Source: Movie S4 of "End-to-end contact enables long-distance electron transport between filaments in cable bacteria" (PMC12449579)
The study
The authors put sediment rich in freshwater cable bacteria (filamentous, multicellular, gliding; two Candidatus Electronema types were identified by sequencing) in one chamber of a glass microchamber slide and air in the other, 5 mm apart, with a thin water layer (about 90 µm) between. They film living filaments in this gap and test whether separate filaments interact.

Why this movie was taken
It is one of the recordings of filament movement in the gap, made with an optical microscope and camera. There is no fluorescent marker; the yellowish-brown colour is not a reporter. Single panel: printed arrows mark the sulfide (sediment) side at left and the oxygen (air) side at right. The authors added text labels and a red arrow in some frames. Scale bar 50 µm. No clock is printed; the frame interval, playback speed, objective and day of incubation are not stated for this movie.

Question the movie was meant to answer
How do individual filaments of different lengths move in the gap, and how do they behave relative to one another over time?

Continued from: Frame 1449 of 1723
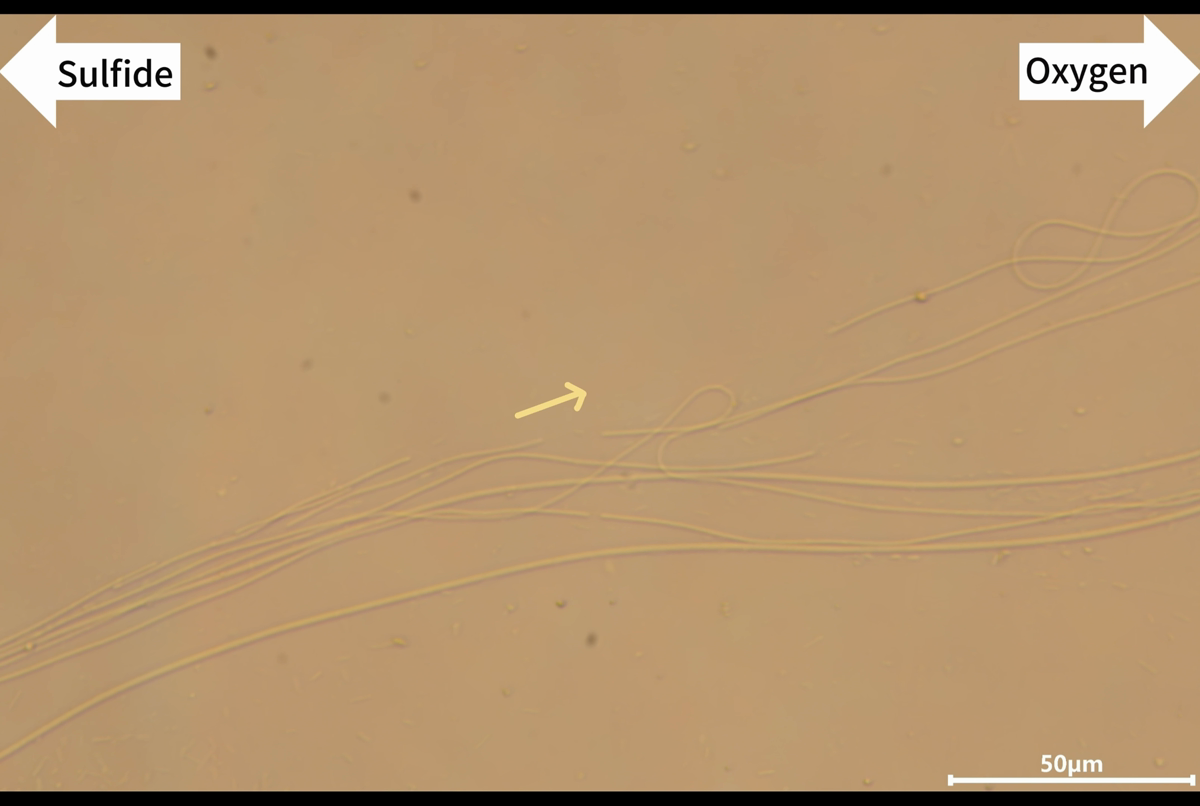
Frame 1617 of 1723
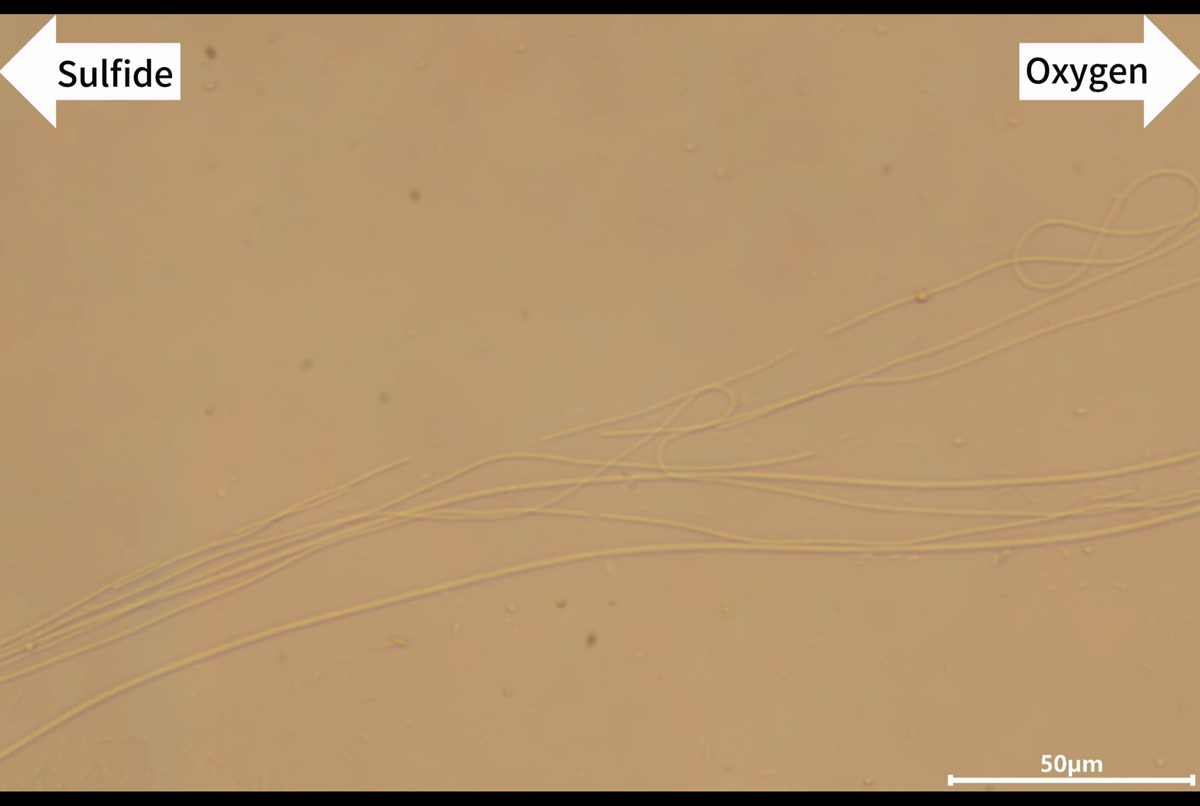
The short filament is making a second approach to its former partner. Its trailing end has come clear of the bundle, so the whole chain can be measured in the open at about 55 µm, the same length as before. This makes its identity firmer, and with it the picture of one filament shuttling back and forth.

Its tip has advanced about 55 µm at a fairly even pace, close to that of its retreat, so its gliding machinery seems to work about equally well in both directions. It passes over the hairpin without visibly dragging it or being deflected, and its line points at the partner's end, now about 8 µm away. Returning to the same target fits a persistent track of secreted material, though attraction to the other filament remains possible.

The partner's end and coil have not moved during this approach. If it moves only on touching, pushing or contact stimulation would gain support over a long-range signal.

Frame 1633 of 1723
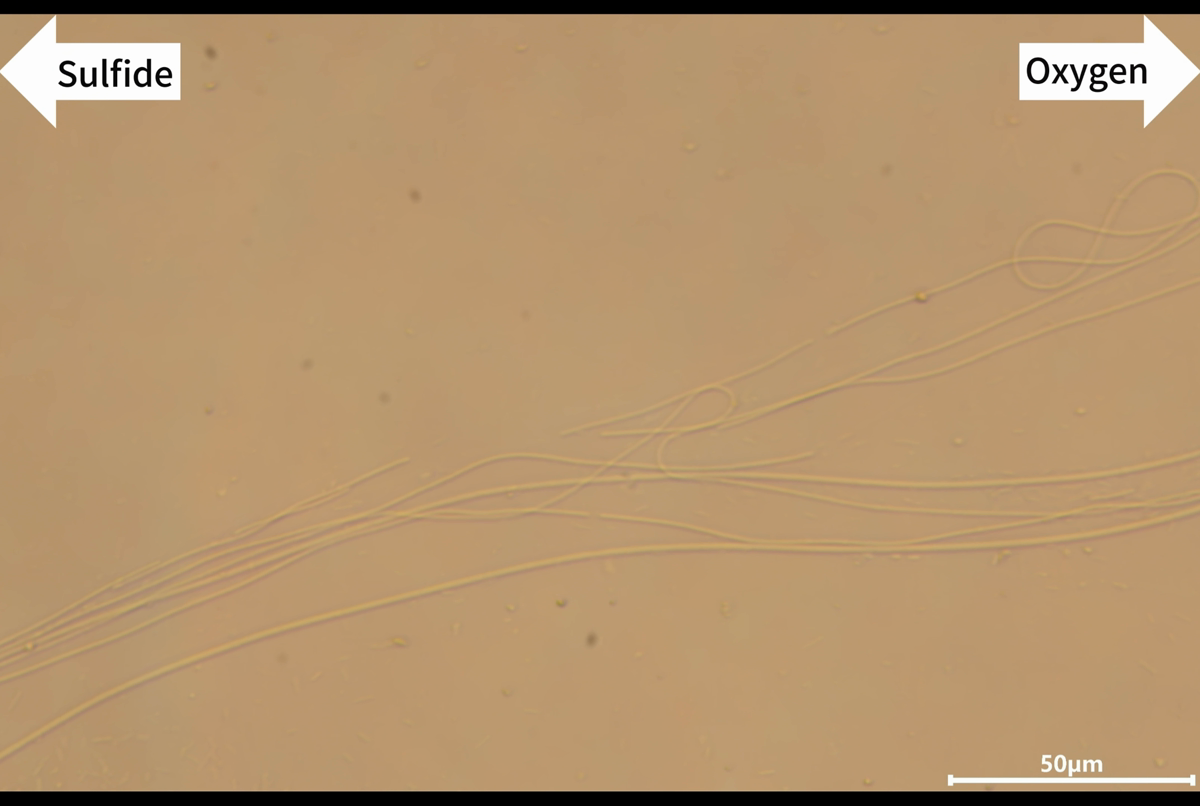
The short filament is still closing on its former partner as one intact chain. Its leading and trailing ends both advance about 3.5 µm toward the air, so it keeps its length of about 55 µm and narrows the gap from roughly 7–8 µm to 3–4 µm. The advance appears in a single step as the compressed image refreshes, so it is probably accumulated gliding and cannot show whether the filament slows near its target.

The partner's end, the particle beside its shaft and its coil have not moved. A neighbour 3–4 µm away is therefore not enough to set the partner moving in this short time, which weakens a diffusible signal acting over that distance, although a delayed response remains possible. The earlier paired travel took place with a break of about a micrometre or less, so the informative part is still to come. The filament's aim stays on the partner's end with no visible searching, as expected if it follows a track of secreted material.

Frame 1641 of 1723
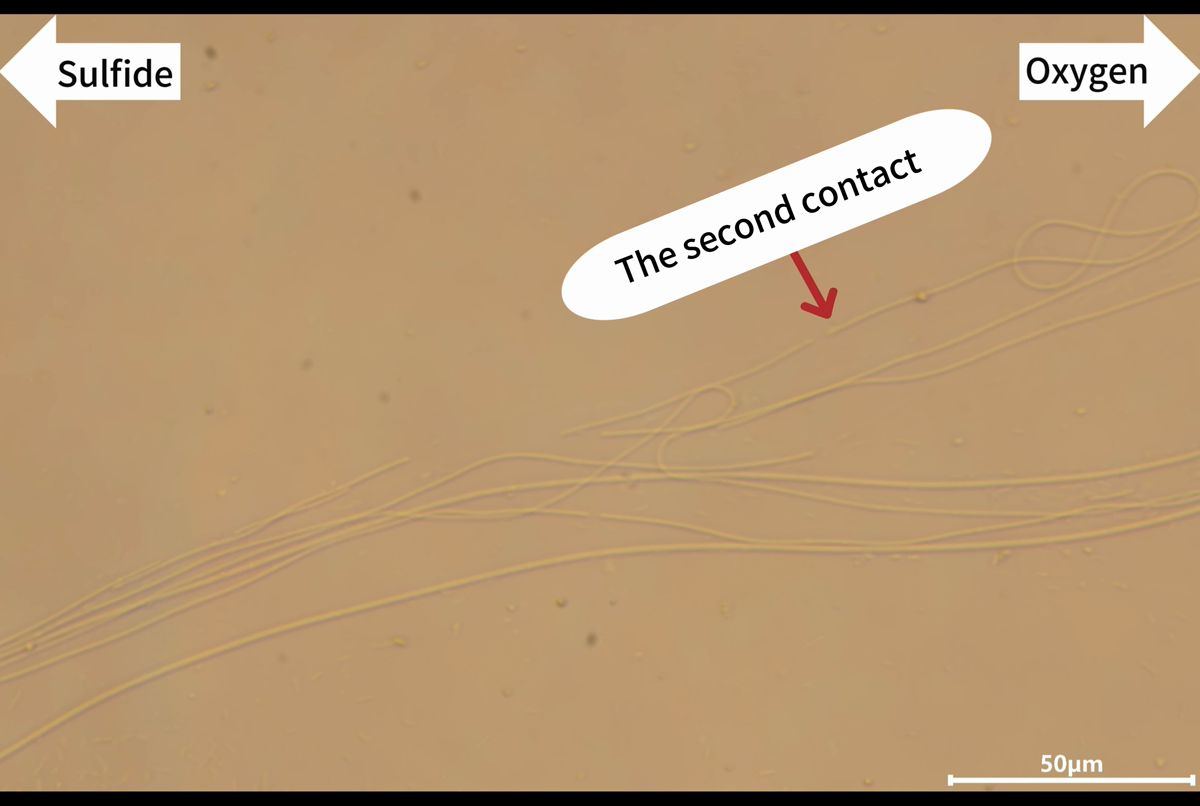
The short filament has come back to the same end of its former partner, but the two have not visibly touched yet. The authors now mark "The second contact" here, while a gap of about 3–4 µm still separates the tips and neither filament has measurably moved. At its recent pace the short filament should have advanced about 2–3 µm, an amount the stepwise refreshing of the picture has held back before, so a deliberate stop before contact is not established.

The partner's end and coil remain still, so there is no sign of it responding ahead of touch. That continues to favour pushing or contact stimulation, though the interval is too short to exclude a slow response to a secreted signal.

The label evidently marks the encounter rather than the exact moment of touching. Closure of the gap followed by partner movement would be the informative sequence, and renewed arching of the strand across the coil, which flattened when the two last parted, would be the clearest sign of a push.

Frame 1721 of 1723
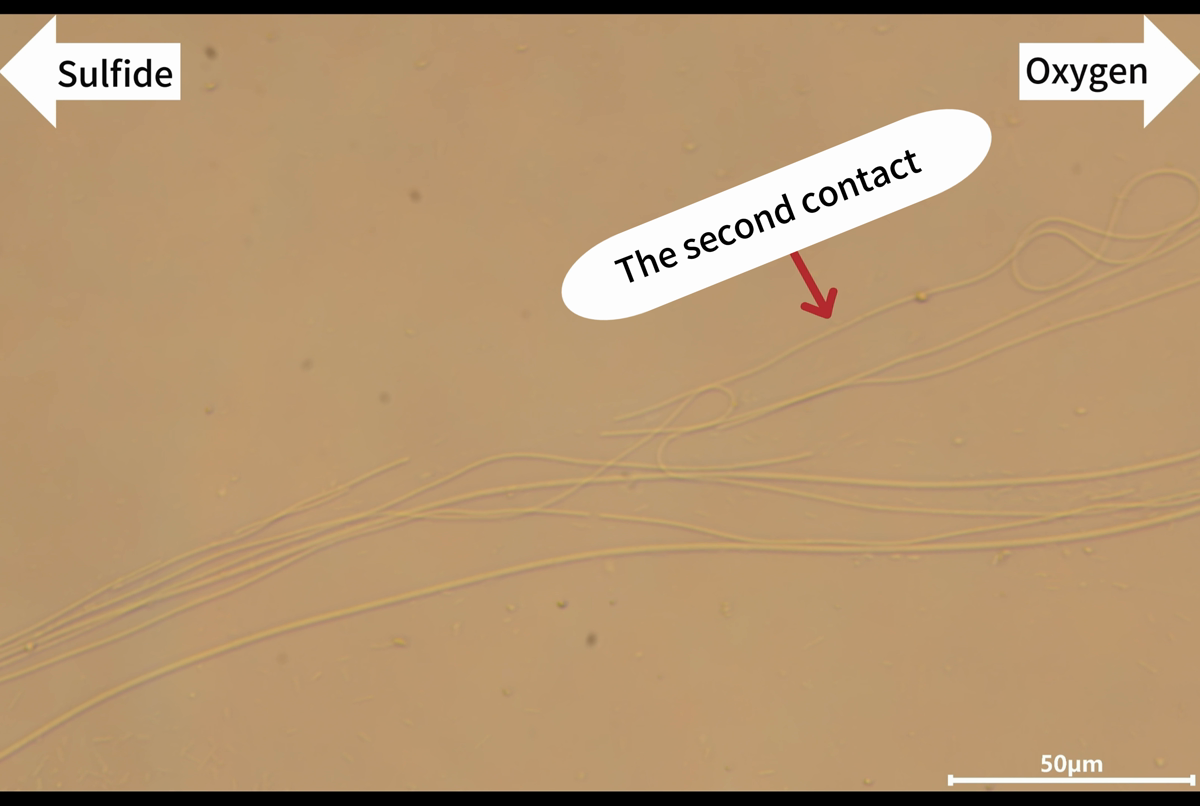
The short filament has reached its former partner again, and the partner has started moving only after the gap closed. The short filament's trailing end advances about 11–12 µm toward the air. Closing the gap took only 3–4 µm of that, so the line ahead must have taken up roughly 8 µm. The partner bends just before its coil, where the nearly flat incoming strand rises into an S-shaped hump about 7 µm high across the near lobe. The far loop barely changes, so the part beyond again carries little length away.

This repeats the first encounter: a still partner, contact, then length fed into the coil. Coincidence is now less likely, and pushing along the shaft is the simplest explanation. Contact-stimulated gliding into a held coil could bend it similarly. The short filament also averages less than half its approach pace, which fits working against a load, although a brief pause would lower the average too. No fusion or electrical link can be read from this, and the movie ends too soon to show another separation.

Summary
Cable bacteria are cell chains that, from other work, conduct electrons from sulfide to oxygen and glide to stay in reach of both. Here a short filament (about 55 µm) glides out of the bundle and meets the end of a longer one near frame 280. The longer filament, still until then, advances with it by about 60 µm, feeding length into a growing coil, while the short one slows to half its solo pace or less. The pair stalls near frame 790. From about frame 817 the short filament reverses and retreats alone; its partner springs back slightly (about 1.4 µm) but keeps its coil. A second filament (about 70 µm) enters from the oxygen side, reverses near frame 1120 and leaves. The short filament leaves the field on the sulfide side near frame 1192, and a chain of the same length re-enters near 1278. By frame 1721 it has met the same end again and the partner has advanced about 8 µm, bending before its coil. Pushing is the best-supported explanation. Playback is about twice as fast between roughly frames 1050 and 1350. The "stationary" neighbours actually creep a few micrometres over the movie.

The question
Partly answered. The two short filaments travel tens of micrometres and reverse as whole chains (frames 1–280, 817–1192, 1017–1233). Filaments running out of view stay nearly in place or creep, and the long partner moves substantially only during encounters. Two short filaments are too few to establish a length rule, and full lengths of long ones are unseen. Individuals can move independently, yet one pair meets end to end twice, with partner movement after each meeting (280–790, 1651–1721) and clean separation once (817–881). The slowing during paired travel, the arching of the partner's strand and its relaxation on parting support temporary mechanical interaction, not fusion. Two of the paper's other recordings also show filaments meeting end to end and parting. Attraction, deliberate searching and electron transfer are not shown, and missing frame times prevent real speeds.

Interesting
1. Two other filament ends, below the central hairpin, creep together. Their gap of about 9 µm in frame 1 shrinks to about 4 µm by frame 1233 and about 2 µm at the end, each end having moved about 4 µm. This could be slow gliding, growth or attraction. The narrowing is clear; they have not visibly touched and the cause is unknown. Track cell septa at higher magnification, and compare end meetings with chance.

2. The partner relaxes only a little after separation (frames 805–835): the strand arched across its coil drops about 2 µm and its end slips back about 1.4 µm, while the large coil stays. The filament is therefore probably elastic, with most of its bends held by adhesion to the glass. The recoil is well supported; what holds the coil is not known. Vary surface coating, or bend and release filaments with a micropipette.

3. The second filament reverses over open glass without visible contact. An internal switch shared along the chain or local chemistry could drive this. The reversal is well supported, its trigger unknown. Film many filaments with oxygen and sulfide microsensors, flatten the gradients, and see whether reversals keep their timing or position.

